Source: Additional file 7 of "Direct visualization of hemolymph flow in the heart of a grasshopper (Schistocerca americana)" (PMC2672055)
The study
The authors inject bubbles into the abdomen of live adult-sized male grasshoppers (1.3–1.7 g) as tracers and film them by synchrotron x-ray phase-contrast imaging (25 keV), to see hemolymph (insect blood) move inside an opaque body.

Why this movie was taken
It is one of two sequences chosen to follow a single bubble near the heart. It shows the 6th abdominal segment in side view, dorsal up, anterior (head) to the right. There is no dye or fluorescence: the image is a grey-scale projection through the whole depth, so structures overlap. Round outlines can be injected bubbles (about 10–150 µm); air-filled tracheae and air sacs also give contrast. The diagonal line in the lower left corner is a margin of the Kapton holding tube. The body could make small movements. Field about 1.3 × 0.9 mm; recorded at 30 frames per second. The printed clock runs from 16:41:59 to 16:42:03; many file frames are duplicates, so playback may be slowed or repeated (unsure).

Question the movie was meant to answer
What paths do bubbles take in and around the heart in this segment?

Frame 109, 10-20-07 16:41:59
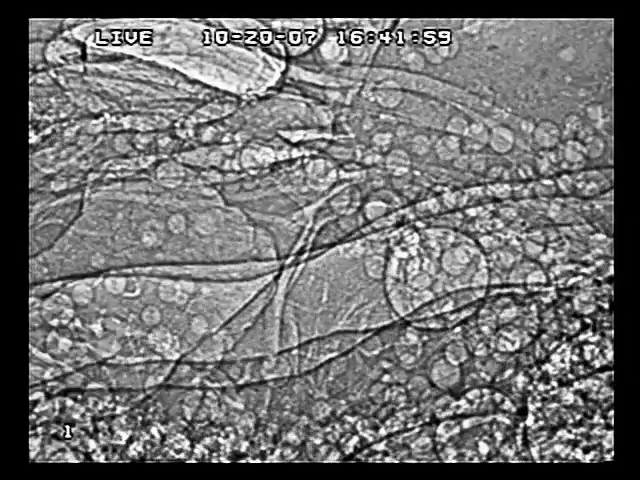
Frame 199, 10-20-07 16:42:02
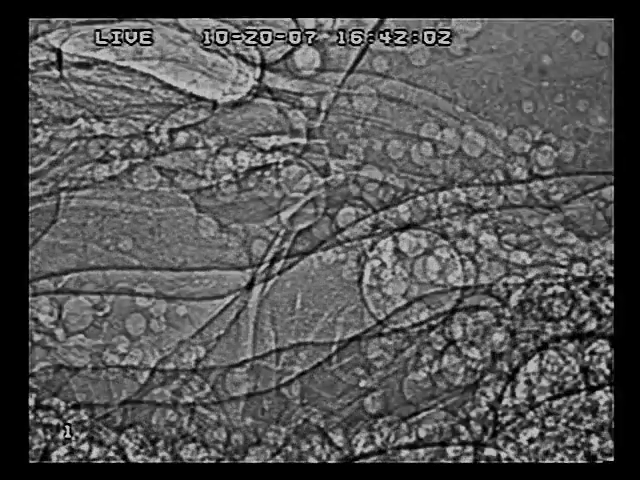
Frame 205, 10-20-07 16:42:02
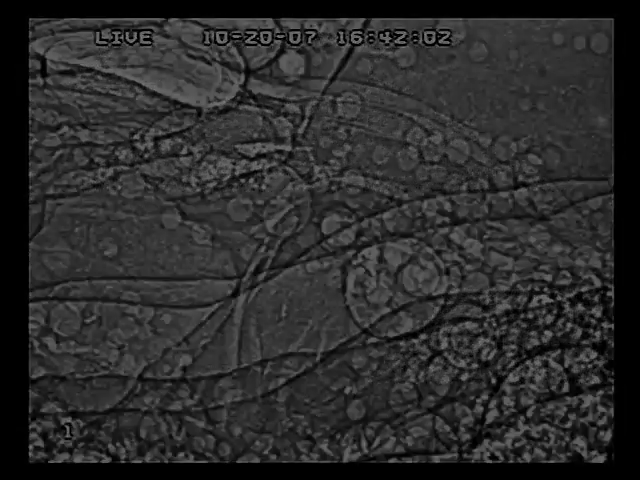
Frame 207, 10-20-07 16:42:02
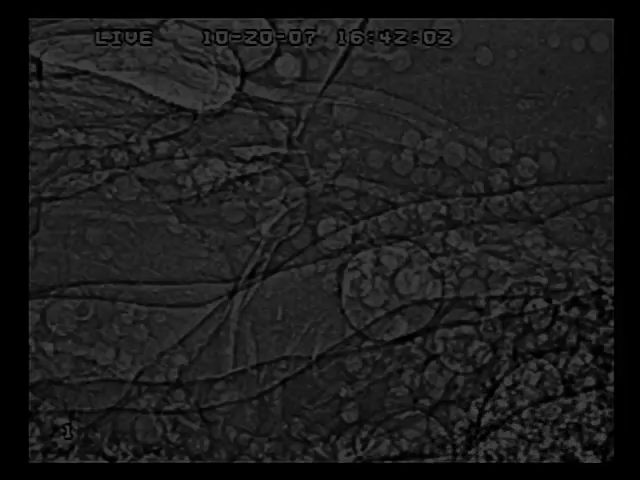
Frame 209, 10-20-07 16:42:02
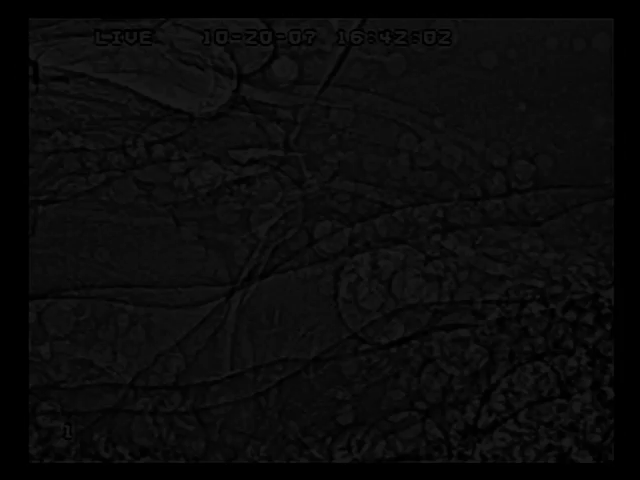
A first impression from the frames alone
Paired edges pulse at irregular intervals, with the headward stretch often narrowing as the posterior one widens. Seen in frames: the posterior gap varies between about 20 and 60 µm and springs open near 42:00.0, 42:01.0, 42:02.0 and 42:02.5, faster than the roughly 2 s rocking. The headward gap often changes in the opposite sense. Inference: opposite changes along one pair of edges could mean fluid shunted along a compliant membrane-bounded channel, such as a pericardial or perivisceral compartment next to the heart. Two sheets sliding at different depths could look the same.

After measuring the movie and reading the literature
Grasshopper air tube stretches often pulse out of step
In this one clip the two lines that pulse are probably the walls of an air tube, and the stretches on either side of a crossing usually change width in opposite directions, but a second clip shows a delay instead, a third shows the whole tube pulsing together, and none shows whether air is moved.

What counts against a general claim comes first. In movie S6 the whole visible trunk pulses in phase (r 0.86-0.96). In S3 distant sites oppose each other in 9 of 9 and 8 of 8 excursions, but intermediate sites are delayed in steps of about 5 frames, so this is a phase lag along the tube, or a shape sliding past, rather than two stretches switching. S5 is mixed; S1 and S2 are not measured. I therefore claim strict opposition for one clip only.

In that clip the reader's observation holds. From 117 distinct frames, the gap behind the oblique tracheae ranges about 18-60 um with unevenly spaced peaks. In 8 of 8 successive openings and closings, the nearer headward site changed the other way; at the farther site it was 6 of 8. Correlations are -0.87 and -0.61 over the first 3.3 s, a cut chosen after seeing the traces, and -0.60 and -0.19 over the whole clip. The last value is not significant.

The anatomy was misread. The lines are very probably the walls of the main longitudinal tracheal trunks, which the paper describes beside the heart and plots at one site. They carry air, so a hemolymph channel is not supported. Nothing in file 7 labels them, so the identity remains inferred.

Body rocking at 0.48 Hz does not explain the 0.94 Hz headward component, though it may contribute to the upper posterior gap, whose best fit is near 0.55 Hz. A sliding bulge is unlikely here because both ends of the posterior bulge widen together (r=0.83). The upper and lower trunks agree at posterior sites (r=0.89). A headward bubble mass slides in step with the headward gap (r 0.70-0.77), but relates only weakly to the upper posterior gap (about -0.4). That hints at local squeezing by moving fluid and organs; cause is untested.

The chief open rival is geometry: one viewing direction cannot separate compression from a flattened tube rolling about a twist. Volume, airflow and heart timing could not be tested here.

All five figures of the paper were viewed; none compares two sites along a trunk. The nearest opened paper shows that parts of a cricket air sac compress with different timing, in three dimensions. What remains is a small new case: one clip of an abdominal trunk whose neighbouring stretches mostly oppose each other. Simultaneous orthogonal views and a heart recording in several animals would decide it.

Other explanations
1. Flattened tube rolling about a twist, so projected width falls on one side and rises on the other: about 30%. For: edges converge or cross at nodes; one view only. Against: both trunks would have to roll together. Not excluded.
2. Bulge sliding along the tube relative to the registration: about 10%. Against in the main movie: both ends of the posterior bulge widen together (x=110 vs x=240, +0.83). In S3 a sliding shape or travelling compression would also produce the observed delays, so S3 is weak support.
3. Two unrelated sheets sliding at different depths: about 5%. Against: tube geometry kept and seen in other movies.
4. Hemolymph shunted in a pericardial or perivisceral channel (reader's inference): about 5%. For: adjacent bubbles share the rhythm. Against: the tube identity above.
5. Body rocking: does not explain the 0.94 Hz headward component (rocking 0.48 Hz, R2 0.95). But the upper posterior gap fits best at about 0.54-0.56 Hz (R2 about 0.4) and only weakly at 0.93 Hz (0.16-0.21), so rocking may contribute there.
6. Repeated frames: excluded as a cause; distinct frames only.

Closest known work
PMC2672055 (source, opened): same tubes and rhythm, diameter plotted at one site; lacks the two-site comparison.
PMC5007674 (opened at keyword passages): bell-cricket air sac seen by 4D microtomography; different positions along one sac compress with different timing, and four prothoracic tracheal trunks change volume differently. It cites modelling in which wall contractions with phase lags push gas. This is the nearest known result for position-dependent compression, with true volumes, but in a cricket thoracic air sac with an 8.7 s period, not two stretches of an abdominal trunk.
PMC6465363 (opened at keyword passages): beetle abdomen and thorax can hold different hemolymph pressures; supports unequal loading, no tube widths.
PMC2944847 and PMC10036482 (search openings only): hemolymph movement in mosquito abdomen and grasshopper wings; no tracheal width.
What is left as new: one clip of a locust-type grasshopper showing adjacent stretches of an abdominal trunk in opposition. Five open-access searches found no such report; older literature is not covered.

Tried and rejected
Fixed-template registration jumped at large excursions; replaced by a chained template. First edge tracking merged both edges; minimum widths added; upper x=460 and lower x=350/460 still failed and were dropped. S1 registered twice, still with jumps and merged edges. S5 tracking unreliable at several sites. S6 was measured as a test of repetition and came out in phase, against the finding. S3 lag analysis turned simple opposition there into a graded delay. The bubble row in the heart gave no usable heartbeat; bubble-mass displacement is a substitute, not a heart recording.

